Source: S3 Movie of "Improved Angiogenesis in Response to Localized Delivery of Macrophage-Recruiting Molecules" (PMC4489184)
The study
The authors implant small polyethylene glycol diacrylate (PEGDA) hydrogel discs that release growth factors into a pocket cut in the mouse cornea, and use fluorescent reporter mice and microscopy to study how host cells and blood vessels respond.

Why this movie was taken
It is a lower-magnification, wider view of the cornea early after implantation, to follow individual cells over time. The mouse is alive and anaesthetised, and carries Csf1r-EGFP, which labels phagocytes including macrophages (green). The hydrogel releases PDGFBB and FGF2. Single panel, confocal time lapse. Labels mark the hydrogel (bright green, top right corner) and the limbal vessels (lower left); vessels have no marker of their own described for this movie. One image about every 90 s, from 3.5 to 5 h after implantation; the printed clock runs from 0.00 to 92.84 min. Scale bar 200 µm.

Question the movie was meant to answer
How do Csf1r-EGFP+ cells behave in the area between the limbal vessels and the hydrogel, and do their number, position or movement change over this period?

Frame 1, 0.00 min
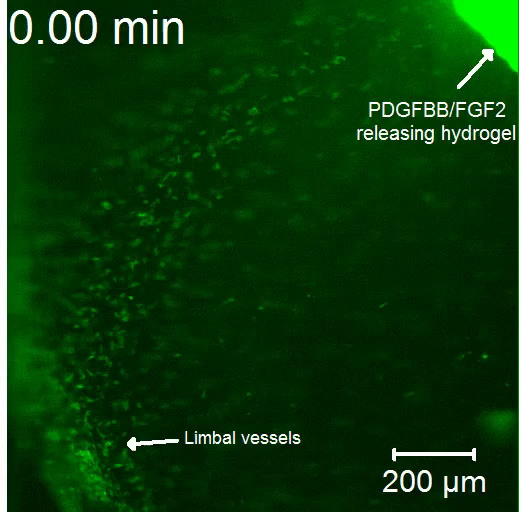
The cornea stays clear by keeping blood vessels out, so its nearest blood supply is the limbal vessel loops at its rim, where resident phagocytes also concentrate. Csf1r-EGFP marks these phagocytes, mostly macrophages and monocytes, though in other work the reporter also appears in some dendritic cells and neutrophils. Cutting the pocket injures epithelium and stroma, and the implanted gel adds PDGFBB, which acts mainly on mural cells and fibroblasts, and FGF2, which acts on endothelium and stromal cells. Any pull on phagocytes could therefore be direct or relayed by chemokines from injured or stimulated stroma, and this movie alone cannot separate the two.

At 3.5 h after implantation, the phagocytes are still mostly a limbal population. They form a curved band along the rim, densest beside the labelled vessels, while the stroma toward the gel holds only scattered cells. Some are elongated or branched, as tissue macrophages often are, and others are compact; blurred ones probably lie out of focus. No crowd is evident at the gel border, though the gel's saturated signal could hide cells there. One frame cannot tell resident cells from newly arrived ones, so the test is whether cells leave this band, multiply or move toward the gel.

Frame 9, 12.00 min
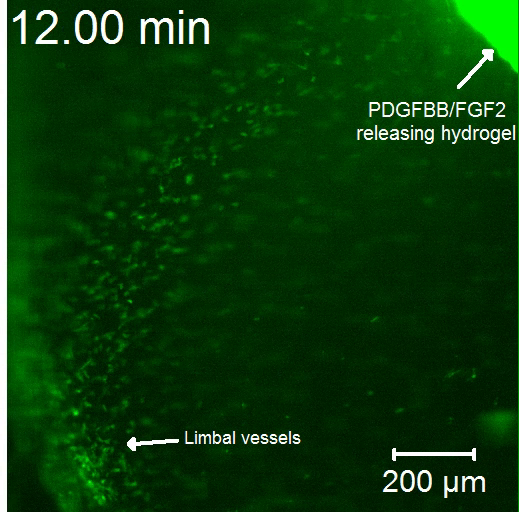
The phagocytes remain mostly a limbal population at 12 min: the band beside the vessels keeps its general breadth and density, and no stream of cells leads from it toward the gel. This does not mean they are inactive. A ring of cells near the limbal vessels opens step by step from about 4.5 min, leaving short, elongated cells in its place by 12 min. A bright cell body beside it keeps its shape and focus throughout, so the cells have probably crawled or withdrawn their processes; a small local change in depth is less likely.

The sparse stromal cells far from the gel do change position, but they shift together, by roughly 35–55 µm, and keep their spacing. That shared motion points to eye movement or tissue deformation rather than chemotaxis, since crawling cells would take separate paths. Any recruitment signal from wound or gel has therefore not visibly redistributed the population yet; 12 minutes is probably too short for slowly crawling macrophages to cross several hundred micrometres of stroma.

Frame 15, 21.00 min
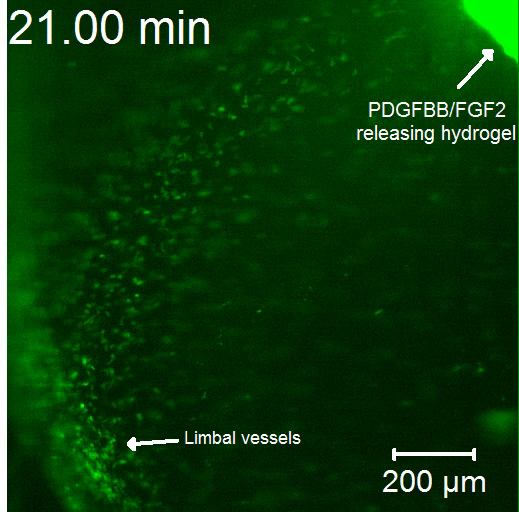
The limbal phagocytes are still remodelling locally, with no visible net migration. A few cells at the outer edge of the band, just beyond the labelled vessels, are elongated at 12 min, form a Y-shaped group by 16.5 min and look more compact by 21 min. Cells extending and retracting protrusions as they probe the matrix could do this, although overlap or slight defocus could mimic it.

Isolated stromal cells, bright band cells and the gel margin all shift the same way, the cells by roughly 15–25 µm. This is mostly tissue or eye movement, and it matches what a macrophage crawling at 1–3 µm/min, as reported in other tissues, would cover in 9 min, so modest migration could be hidden. A small branched cell becomes distinct inside the band's corneal edge from about 16.5 min, but it stays put thereafter and probably came into focus. The stroma toward the gel remains sparsely populated, so recruitment is not yet evident.

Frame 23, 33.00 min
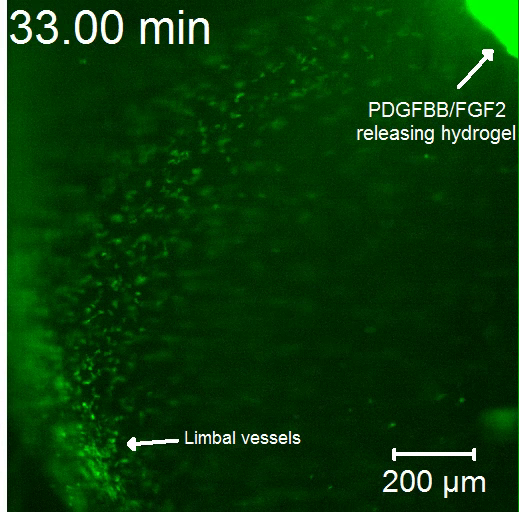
The limbal phagocytes are still holding their ground: over these 12 minutes the band neither broadens toward the gel nor sends out a visible column of cells. Inside it, cells keep reshaping. A mid-band group of elongated cells stays in roughly the same place from 21 min, then looks like a brighter, angular cluster by 31.5–33 min. That would fit phagocytes extending processes or jostling without travelling, although overlap at slightly different depths could also produce it. Near the limbal vessels, cells also draw together into a new, smaller ring from about 24 min and still outline it at 33 min, while bright cells beside it stay sharp, so this is probably local rearrangement.

The sparse stromal cells farthest from the gel jump together between 31.5 and 33 min. The same cells remain recognisable about 60–100 µm away from where they were, with their spacing kept, while the band and gel margin hardly move. Macrophages could not crawl that far in 90 s, nor in step, so part of the cornea has been carried sideways, probably by eye movement or flexing. The elongated one dims and a lower one brightens, so depth changes too. Several compact cells between band and gel, which had become visible by 31.5 min, are lost in the same step; their disappearance is probably not departure.

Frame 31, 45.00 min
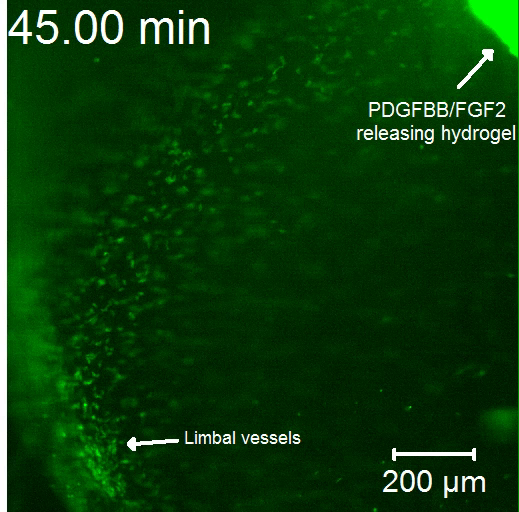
The limbal phagocytes are still staying put as a population, and the displaced stroma beyond them is springing back. Sparse cells far from the band end about 45–80 µm from where they were at 33 min, but they move as one group: the elongated cell, the close pair and the two compact cells lurch back and forth several times before settling at 42 min, with their distances from one another almost unchanged. Cells crawling on their own would not keep such a pattern. The gel margin and mid-band cells shift much less, so this part of the cornea has flexed or slid, probably with an eye movement, rather than the whole eye drifting.

The far cells therefore look anchored in their stroma, as resident macrophages would be, although movements of a few micrometres would be hidden by the lurches. Within the band, the angular mid-band cluster keeps its place while its neighbours change shape, which fits local probing. The band has not clearly thinned or advanced, and no crowd forms at the gel, so recruitment is not yet evident.

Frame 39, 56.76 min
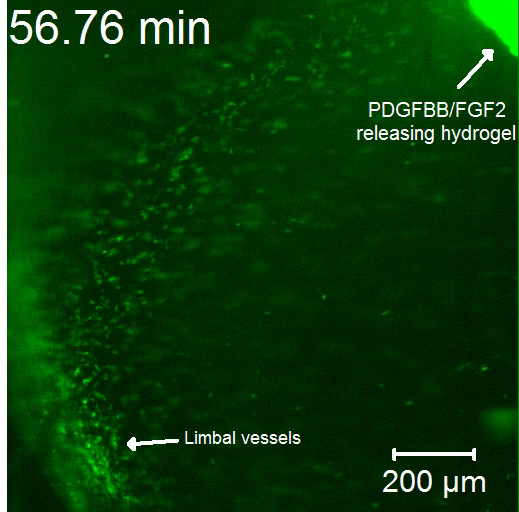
The limbal phagocytes are still remodelling within their band rather than leaving it together. The loose mid-band cluster becomes a compact, two-part group by about 49 min, draws out into a chain along the band by 52–55 min, and then splits into shorter pieces. Cells aligning along collagen or an unseen vessel could do this, and so could a changing focal depth, since a flat optical section through the domed cornea catches only part of the layer.

On the band's corneal side, a few compact cells now appear to crawl. One moves about 20 µm away from the limbus between 49 and 54 min, roughly 5 µm/min, while softly focused cells beside it stay where they are. Another drifts nearly 40 µm in about 10 min. Neighbours that do not share the motion make tissue drift a poor explanation. The speed would suit a monocyte or neutrophil better than a settled macrophage: in mouse skin wounds, resident cells were nearly still, while recruited monocytes averaged about 5–10 µm/min (PMC4182700).

The stromal cells far from the gel shift only about 12–16 µm, all together, so they remain anchored. A handful of crawling cells is not yet recruitment, and none accumulate visibly at the gel.

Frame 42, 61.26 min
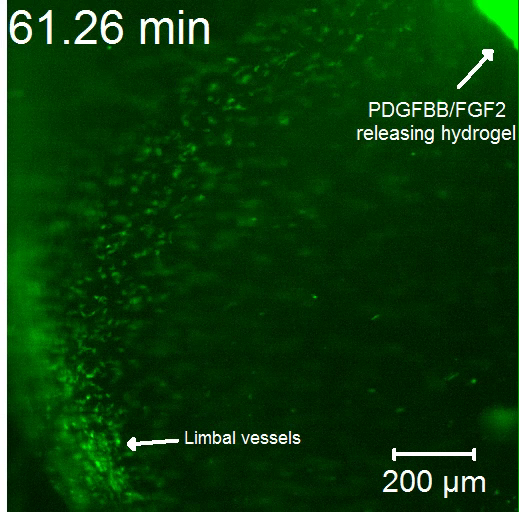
The phagocytes remain a limbal population, and most of the displacement in these 4.5 minutes comes from the cornea deforming around them. Sparse stromal cells farthest from the gel shift about 25–40 µm, partly back toward the limbus, and keep their spacing as they go. Cells nearer the gel, along with its margin, move a similar or smaller distance the opposite way. A graded pattern like this suggests tissue stretch or tilt, or eye motion during the scan, rather than cells crawling apart.

Compact cells remain visible between the band and the gel, but their number does not clearly rise. Inside the band just above the limbal vessels, short separate cells give way to curled or branched shapes by about 60 min, and some persist to 61 min. Process extension would fit, but so would a new focal plane through the dome. No cells visibly collect at the gel.

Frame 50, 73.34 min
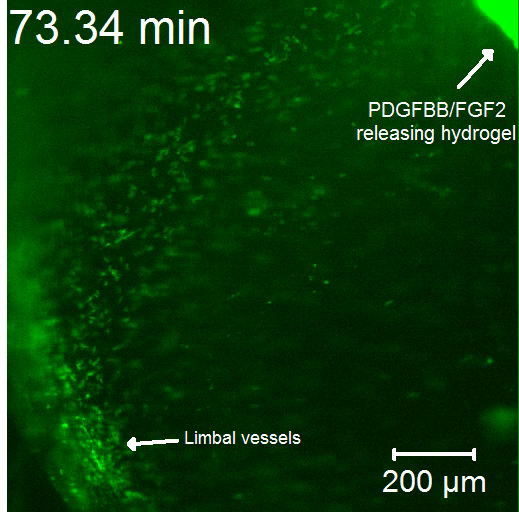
Phagocytes are becoming more numerous in the stroma between the band and the gel, although most still lie at the limbus. Distinct compact cells in this stretch rise from about 13 at 61 min to about 24 at 73 min, while cells farther from the gel do not increase comparably. Some of the newcomers crawl: near the gel's side, one bright cell moves about 35 µm away from the limbus between 67 and 73 min, roughly 6 µm/min, leaving a compact neighbour and a softly focused cell in place. A loose group nearby also draws out into a chain. This could be an early influx of monocytes, macrophages or neutrophils; a local change in depth could add cells to the count, but would not carry one past still neighbours.

The far stromal cells, by contrast, shift about 45–60 µm away from the limbus while keeping their spacing, with more than half of that in the first 90 s. That is rebound from the preceding deformation, and the gel margin barely moves.

Within the band, separate mid-band cells give way to a branched, net-like group from about 69 min, while cells nearer the limbus form a thin, aligned streak by 72 min, as cells probing along stromal fibres might. No crowd is visible at the gel itself.

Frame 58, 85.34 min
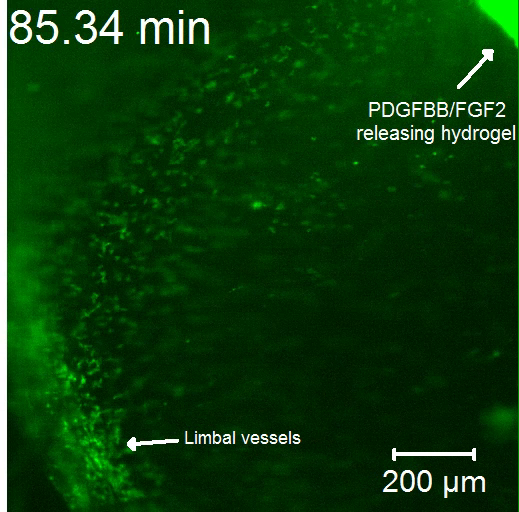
Individual phagocytes are now clearly crawling through the stroma between the band and the gel, where compact cells rise further, from about 24 to 35. One bright cell travels about 45 µm toward the gel from 73 to 79 min, roughly 8 µm/min, then stops. Another, nearer the gel, leaves the side of a stationary cell and covers about 40 µm in 4.5 min before halting. A third moves about 45 µm away from the limbus from 79 to 85 min on a different heading. Softly focused cells among them hardly shift, and the separated far cells move only about 20 µm together over the whole interval, so drift cannot explain these separate paths. Running in different directions and then pausing resembles recruited monocytes in mouse skin wounds, which wandered through the matrix and then stopped (PMC4182700); neutrophils remain possible.

Depth still affects the count: cells far from the gel fade while a diffuse body on the band's corneal side tightens into a bright spot, so the tissue is probably tilting.

In the band, the aligned streak breaks into short cells by about 79 min, and the mid-band net loosens, then looks compact again by 84–85 min, as local probing would do. The gel border still shows no accumulation.

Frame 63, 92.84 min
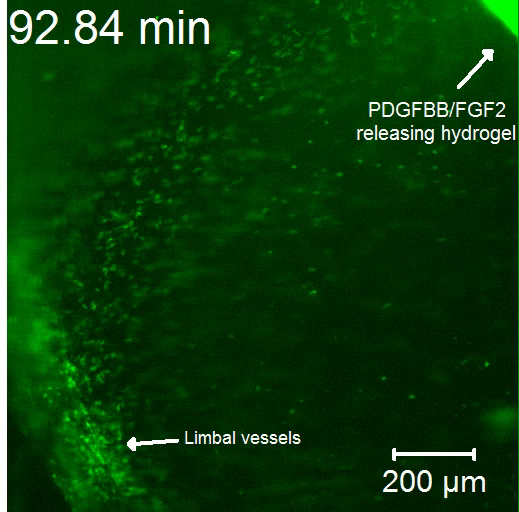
The phagocytes end the recording, about 5 h after implantation, still concentrated at the limbus, but the stroma between the band and the gel now holds about 30 distinct compact cells, as it did minutes earlier. Most are pausing or wavering: the cell that ran toward the gel stays within about 15 µm from 87 min onward, and a neighbour moves back and forth without net travel. Newly recruited phagocytes settling to search the matrix would look like this.

The cornea lurches once more at 86.8 min, carrying the far stromal cells about 75–120 µm sideways together and returning them by 88 min, while the gel margin moves under 10 µm. The bright spot on the band's corneal side fades in that same step, and small cells far from the gel sharpen by 88 min where blurred bodies lay before, so these changes probably reflect depth rather than departure or arrival.

In the band, the compact net opens and cells lower down align into a streak from about 88 min, which fits continued local probing. No crowd borders the gel; its glare could still hide cells there.

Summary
The cornea keeps vessels out of its clear centre, so most of its phagocytes lie near the limbal blood supply. The pocket wound and the gel's PDGFBB and FGF2 could draw them inward, directly or through chemokines from the stroma. From 3.5 to 5 h after implantation, the Csf1r-EGFP+ cells remain mainly a limbal population, in a curved band from 0 through 92.84 min. Cells in the band repeatedly rearrange: a ring opens between 4.5 and 12 min, a new one forms by 25 min, and clusters, chains, nets and streaks follow (49–57, 69–73 and 88–93 min). Bright neighbours often stay unchanged, so much of this is probably local crawling and probing, though depth contributes. Far from the gel, sparse cells keep their mutual spacing for the whole recording; their large jumps (33, 87 min) are tissue motion. Between band and gel, compact cells rise from fewer than 10 in the first 12 min to about 30 by the end, and some crawl at roughly 5–9 µm/min. No crowd becomes visible at the gel.

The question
The main population does not change position: at 0, 21, 56.76, 73.34 and 92.84 min most labelled cells are still in the limbal band, and no stream reaches the gel. Number does change in the stroma between band and gel, where distinct compact cells go from about 7 at 12 min to 16 at 57 min, 24 at 73 min and 32 at 93 min. The rise holds when moments with similarly sharp far cells are compared, so a modest early influx is likely; a regional change in depth could still supply part of it, because the count halves at the 33 min jump and the sharply seen band shifts toward its limbal side. Movement is clearest from 49 min onward: individual cells run about 20–50 µm past stationary neighbours, on different headings, then stop, so a net pull toward the gel is not shown. In the paper's companion recording, cells near blank and VEGF gels largely keep their arrangement while those near a PDGFBB/FGF2 gel rearrange within minutes, which links motility to these factors; this movie alone has no such control. The gel's glare could hide cells at its border.

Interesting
1. The far stroma and the stretch nearer the gel hold cells that behave differently. Far cells, including an elongated one recognisable from 0 to 92.84 min, keep their spacing to within about 30 µm, while compact cells nearer the gel run and pause. In mouse skin wounds, resident cells were nearly still while early monocytes migrated at about 5–10 µm/min and then stopped (PMC4182700). Resident macrophages may therefore be anchored while monocytes patrol, but neutrophils also carry Csf1r reporters (PMC5834790). Confidence is moderate; z-stacks with Ly6G, CCR2 and CX3CR1 markers would test it.

2. The gel's bright margin recedes by roughly 50–60 µm, and softly focused cells between band and gel drift about 30 µm in a similar direction. Oedema or gel sliding could strain the stroma and alter cell guidance, but changing depth or loss of gel signal may contribute. Confidence in a mechanical cause is low to moderate; second-harmonic collagen imaging with fixed beads would test it.

3. The area beside the limbal vessels brightens by about 20%, only slightly more than the haze of the adjacent rim, and the number of separable cells there rises little. Monocytes may be leaving blood there before entering the cornea, but crowding prevents a reliable count and focus could explain it. Confidence is low; labelled vessels, photoconverted cells and unloaded-gel controls would separate entry, wound response and growth-factor effects.

